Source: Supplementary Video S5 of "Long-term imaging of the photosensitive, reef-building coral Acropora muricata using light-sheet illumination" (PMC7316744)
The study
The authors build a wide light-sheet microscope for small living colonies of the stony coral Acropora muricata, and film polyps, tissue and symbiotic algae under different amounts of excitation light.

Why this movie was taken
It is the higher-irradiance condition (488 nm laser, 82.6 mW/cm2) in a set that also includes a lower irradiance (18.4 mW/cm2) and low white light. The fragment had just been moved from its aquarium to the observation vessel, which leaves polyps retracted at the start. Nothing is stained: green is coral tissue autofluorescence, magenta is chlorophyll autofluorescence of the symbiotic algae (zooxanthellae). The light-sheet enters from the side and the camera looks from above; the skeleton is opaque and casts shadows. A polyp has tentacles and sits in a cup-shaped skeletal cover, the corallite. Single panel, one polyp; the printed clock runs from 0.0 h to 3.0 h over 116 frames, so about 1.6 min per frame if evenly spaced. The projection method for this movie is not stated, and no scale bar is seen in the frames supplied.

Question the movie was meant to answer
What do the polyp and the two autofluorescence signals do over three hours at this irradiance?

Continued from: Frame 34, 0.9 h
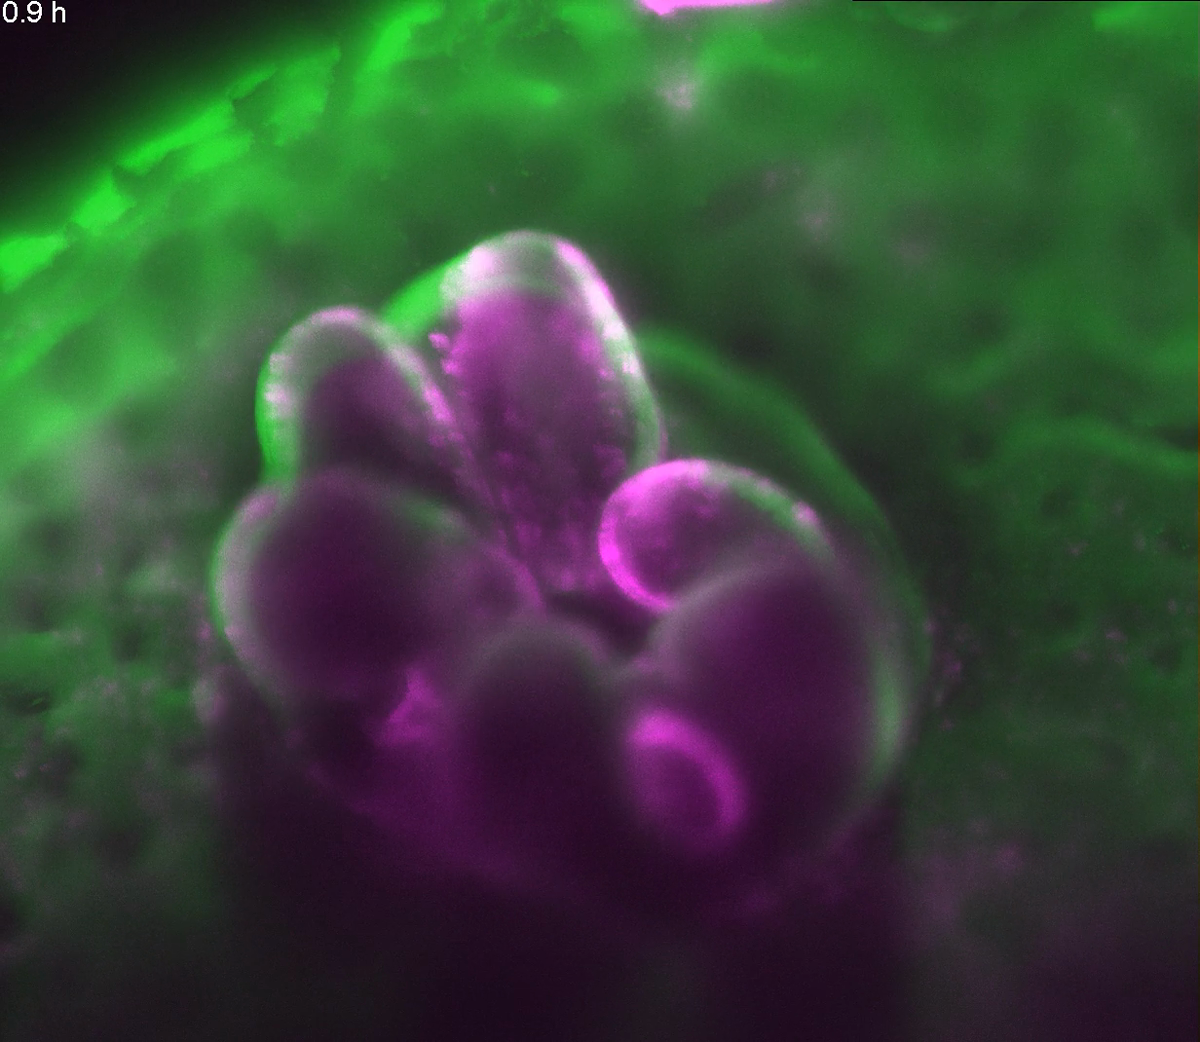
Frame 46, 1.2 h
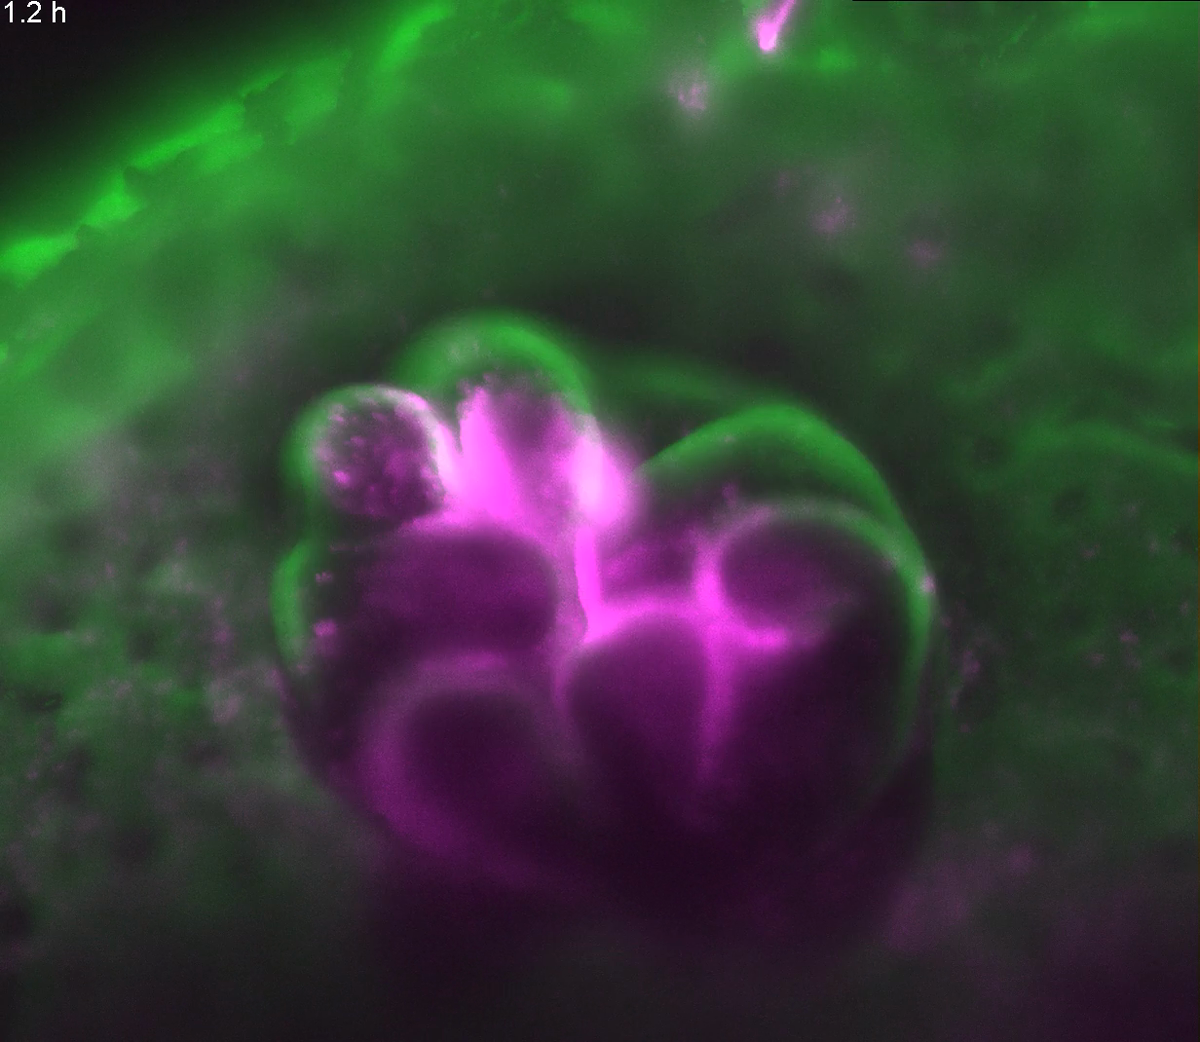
The polyp first opens its crown wider, then abruptly contracts. By 1.1 h a new tentacle has emerged between the rear and right ones. It begins as a beaded algal loop curled toward the mouth, rounds into a dome, then swings outward into a finger. The right tentacle also turns outward, and another tip appears on its flank, so opening involves both filling and unfolding, making a fan around a narrow centre.

Within about three minutes the fan collapses: tentacles shorten and crowd inward together. This speed and coordination suggest muscle contraction, probably spread by neurons, expelling water; in another stony coral, a neuropeptide found in tentacle and mouth neurons makes polyps contract (PMC7287070). Handling, touch, light or spontaneous activity could be the cause; one event cannot tell.

Chlorophyll signal becomes intense between the shortened tentacles, probably because their algae are packed together, although changed shading may contribute. Host fluorescence forms broad caps on the outward-facing tissue, so the two signals separate further. In the surrounding tissue sheet, by contrast, host fluorescence has faded to roughly half its early level, even on the far side that the crown does not shade. Bleaching of the pigment or a change in focus could explain this; the dark gaps there have blurred too.

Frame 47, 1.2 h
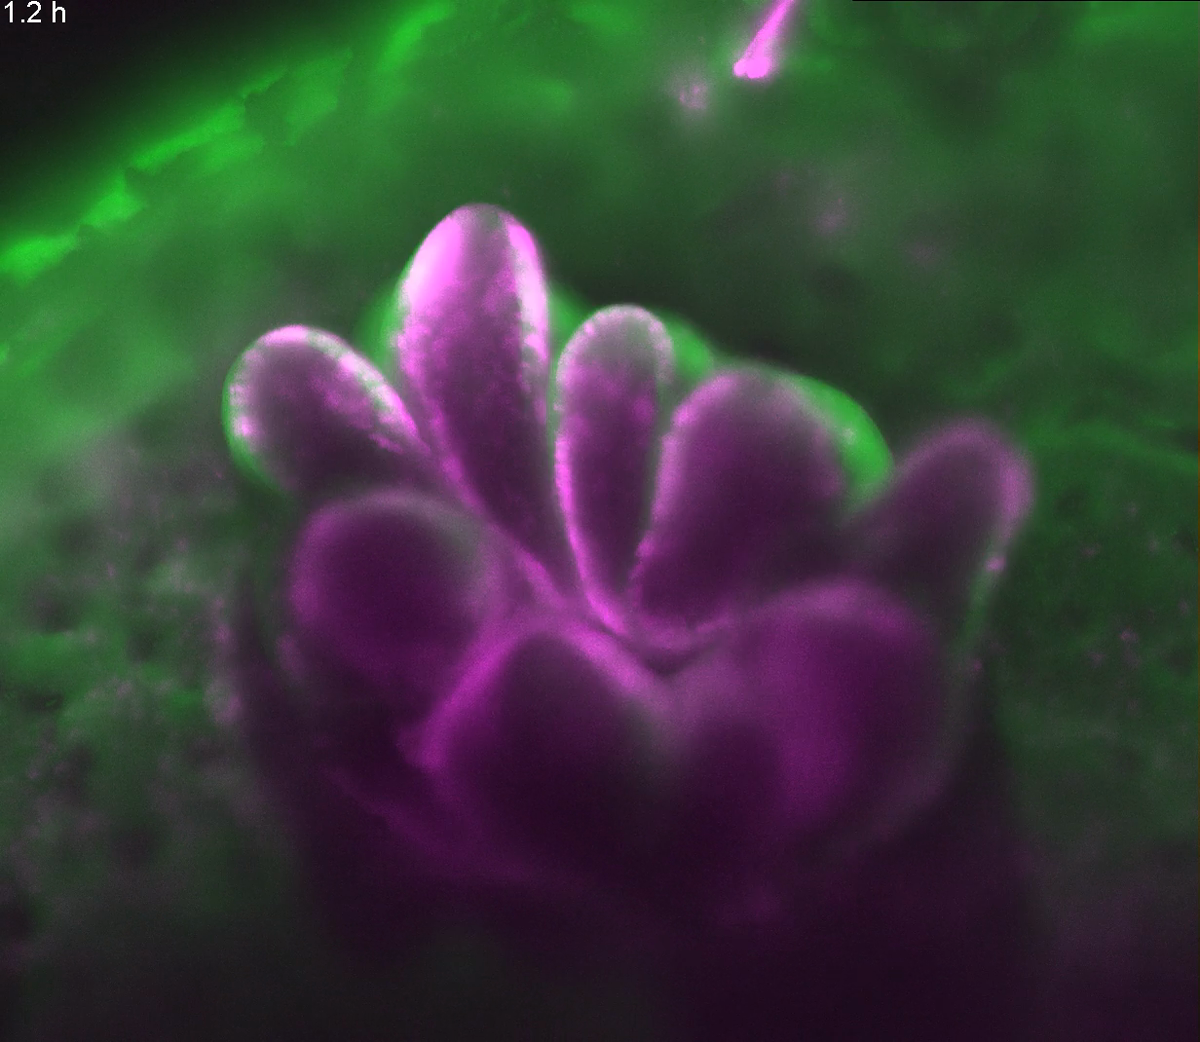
The polyp reverses its contraction within the few minutes the clock still rounds to 1.2 h. The tentacles lengthen and fan outward again, and at least eight can be distinguished around a narrow centre. Such quick recovery suggests that the muscles relaxed and gut fluid, retained or shifted elsewhere in the colony, refilled the tentacles. The collapse was therefore a reversible response rather than lasting withdrawal, although its trigger remains unknown.

As the tentacles stretch, the intense chlorophyll patches between them give way to algae-lined walls around dim centres. That reversal supports packing, together with changed shading, over any change in algal number. The rear tentacle becomes the longest, with strong chlorophyll signal along both flanks near its tip.

Host-fluorescent caps now show mainly as arcs behind the tentacles, so they are more likely body wall than tentacle tissue. Beyond the corallite, a slender chlorophyll-bearing strand persists and reaches farther into view. It is far thinner than this polyp's tentacles and shows no algal patches, so it is more likely a filament, perhaps an alga, than a neighbour's tentacle.

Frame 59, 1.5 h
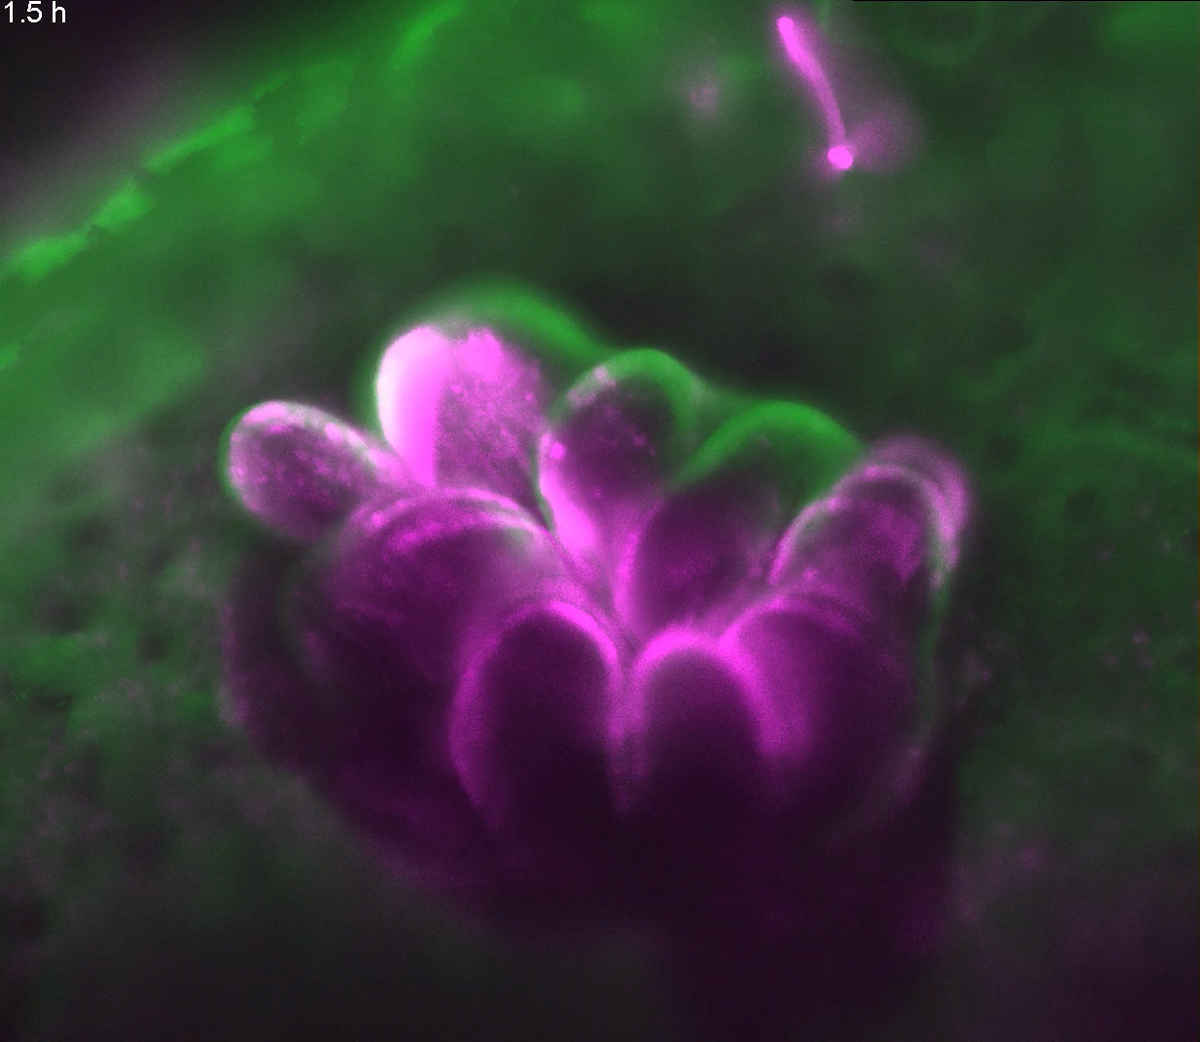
The polyp is closing its crown again, more gradually than in the earlier collapse. The tentacles stay spread until about 1.3 h, even opening a narrow central gap. Then the front ones swell or bend inward over it by 1.4 h, and finally the rear tentacle shortens sharply, leaving a compact bud. Repeated outlines on the left and right tentacles suggest they are still moving. This sequence fits local muscle bending followed by wider shortening, probably with some water expelled. Recurrent contraction may be normal activity or a response to light; this movie alone cannot separate them.

As the rear tentacle shortens, its algal clusters crowd together, again consistent with packing. Host fluorescence broadens into scalloped arcs following individual tentacles, so I now think some of it belongs to their outer walls, exposed as they curl, rather than only to body wall.

The strand beyond the corallite almost leaves view for one frame near 1.3 h, then returns and stays extended, with a bright tip, while this crown closes. As a probable filament, it says nothing about whether other polyps contract.

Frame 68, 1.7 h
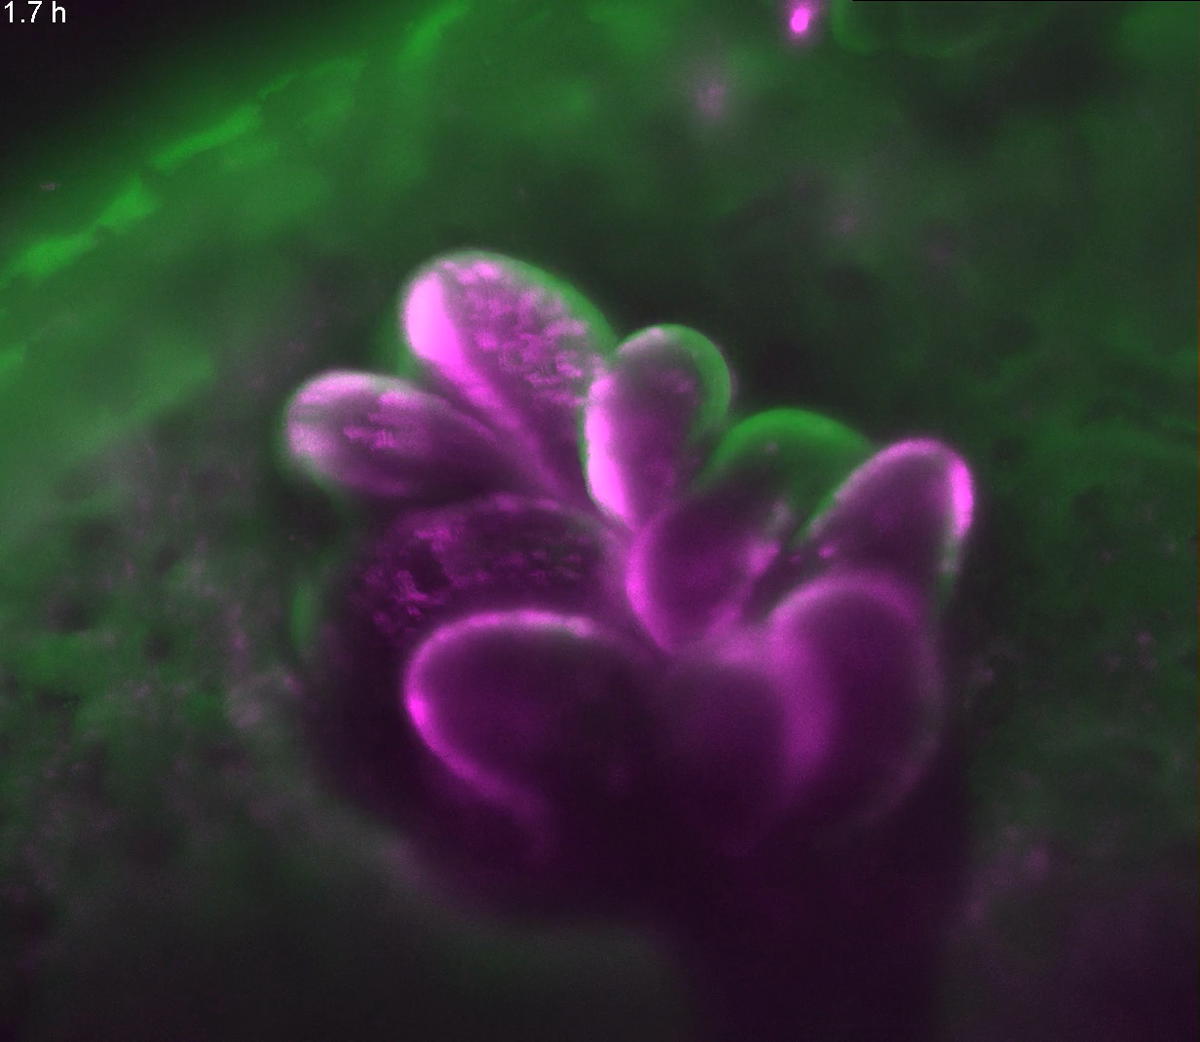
The polyp is moving its tentacles singly rather than closing its crown, so the compact bud I described at 1.5 h was mainly a passing phase. The rear tentacle extends, shortens and extends again, at least twice, within minutes, while its right-hand neighbour changes little. Local muscle action, with fluid shifting in and out of that tentacle, explains this better than whole-polyp contraction. Each time it shortens, a broad arc of host fluorescence opens behind it, then narrows to a thin rim on extension. Some apparent shortening may therefore be curling that exposes the outer wall.

The front left tentacle collapses into a pointed, folded shape, then into bright algal fragments, opening the centre of the crown. It refills within minutes and swings outward. The left tentacle beside it becomes dim and mottled, probably shaded or partly deflated.

The strand beyond the corallite pulls back within about two minutes, leaving mostly its tip, while the rear tentacle lengthens. A filament swinging or lifting out of view would look the same, so this need not be a muscular withdrawal.

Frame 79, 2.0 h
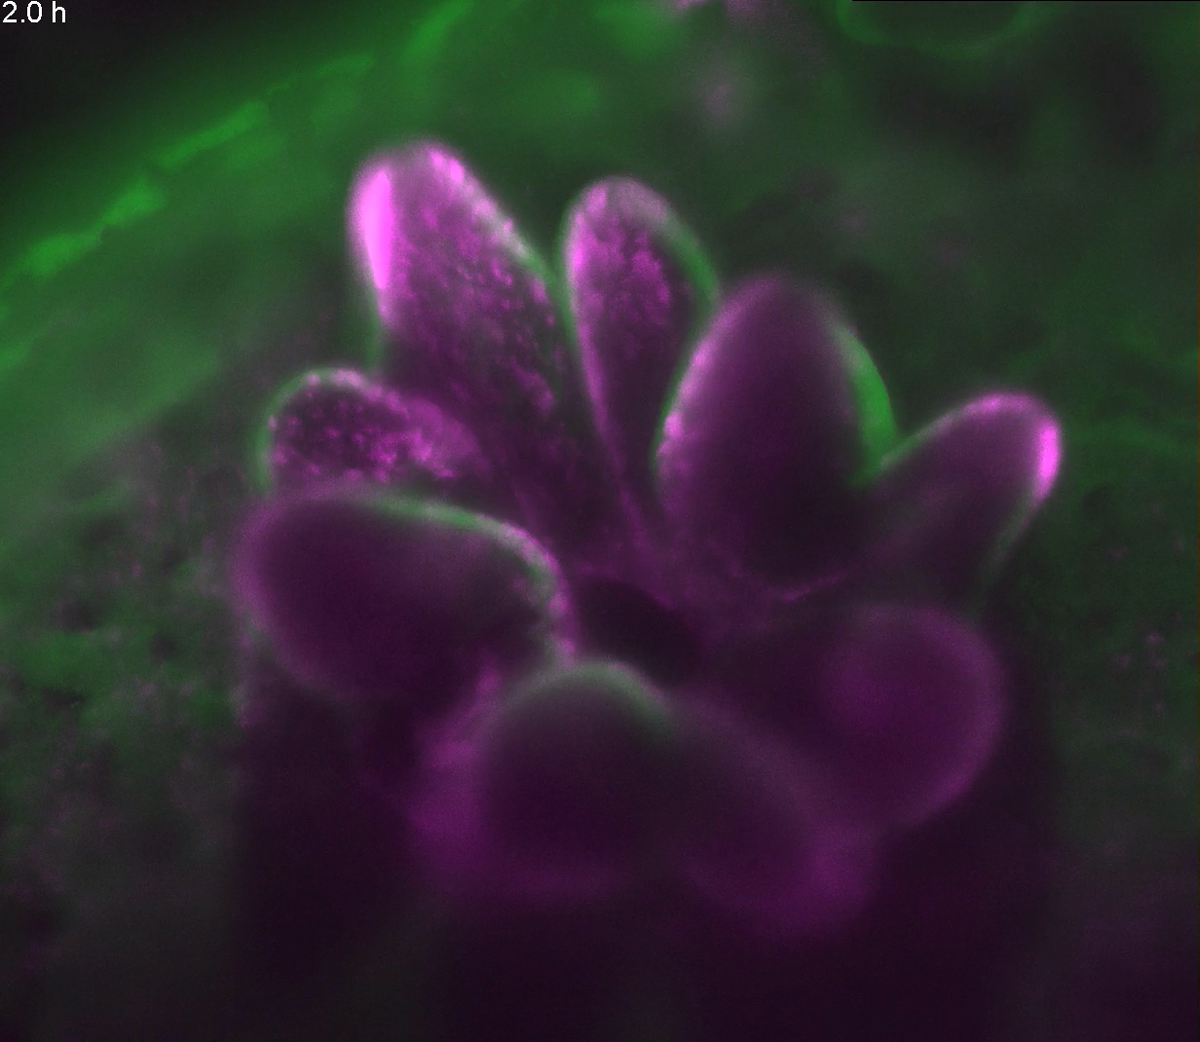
The polyp is opening its crown to its widest spread so far, mostly by unfolding and refilling tentacles. The tentacle two places right of the rear one, curled toward the mouth at 1.7 h, swells, uncurls and stands outward by 2.0 h. The broad host-fluorescent arc behind it narrows to a rim on its outer side, supporting curling as what exposes that wall. The front tentacles spread outward too, leaving a dark central gap, probably over the oral disc; the mouth itself cannot be resolved.

Individual tentacles still contract during this opening. The rear one lengthens, shortens abruptly near 1.9 h, then re-extends; the front right one crumples and refills within minutes. The small rear-left tentacle ends shortened, its algal clusters crowded. The mottled left tentacle refills into a smooth dome, so partial deflation explains its earlier mottling, though its continuing dimness suggests shading too.

After two hours, this irradiance has not caused lasting retraction. The strand's tip beyond the corallite leaves view as this crown opens, with no matching movement of the polyp.

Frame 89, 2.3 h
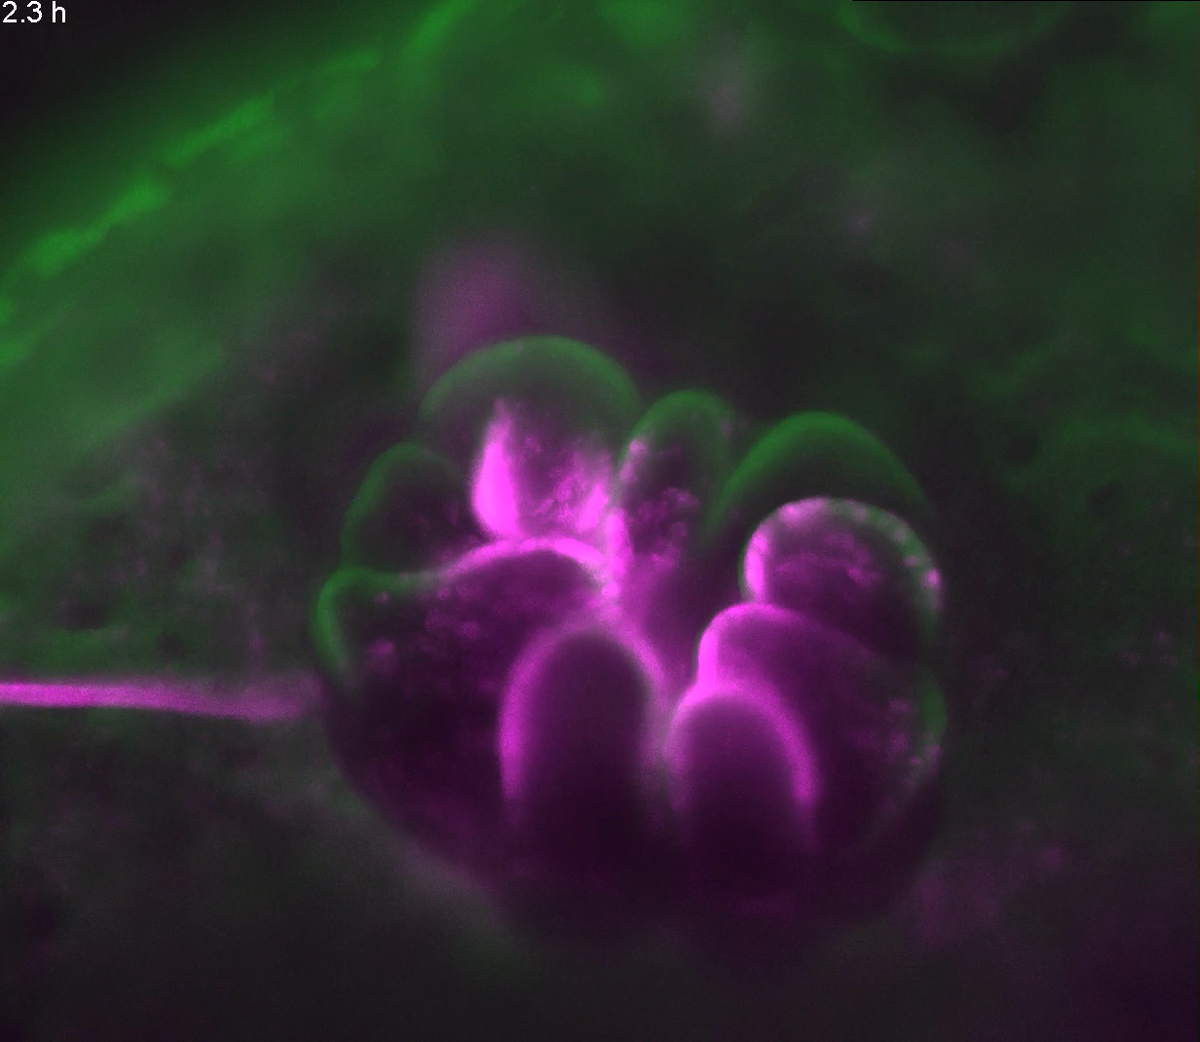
The polyp has snapped its crown shut, and this time two candidate triggers come first. Until about 2.2 h it stays widely spread, and the small rear-left tentacle refills and stretches outward, thinning its crowded algal clusters. Meanwhile a slender chlorophyll-bearing strand, probably a filamentous alga, arrives from beyond the corallite, bends, straightens and reaches the crown's shadow beside the left tentacle. Its true end may be hidden in shadow, so contact is not shown. Then the rear-left tentacle shortens alone, its algae crowding again, one frame before the rest.

About five minutes after the strand reaches the shadow, all the tentacles shorten and curl toward the mouth within one frame interval. Such coordination suggests excitation spreading through the nerve net to the muscles, started perhaps by touch, a chemical cue or the first contracting tentacle. That tentacle also shortened alone at 2.0 h without a closure, and earlier closures had no visible trigger, so coincidence remains possible. A faint chlorophyll haze near the rear tentacle's former position may record motion during acquisition.

Chlorophyll brightens along the infolded tentacles, again consistent with packing and altered shading. Outer walls show as host-fluorescent arcs, but the one behind the rear tentacle is only a little over half as bright as in the 1.2 h collapse, while chlorophyll in the contracted crown is nearly as bright. Weaker illumination alone would dim both, so host signal is probably being lost.

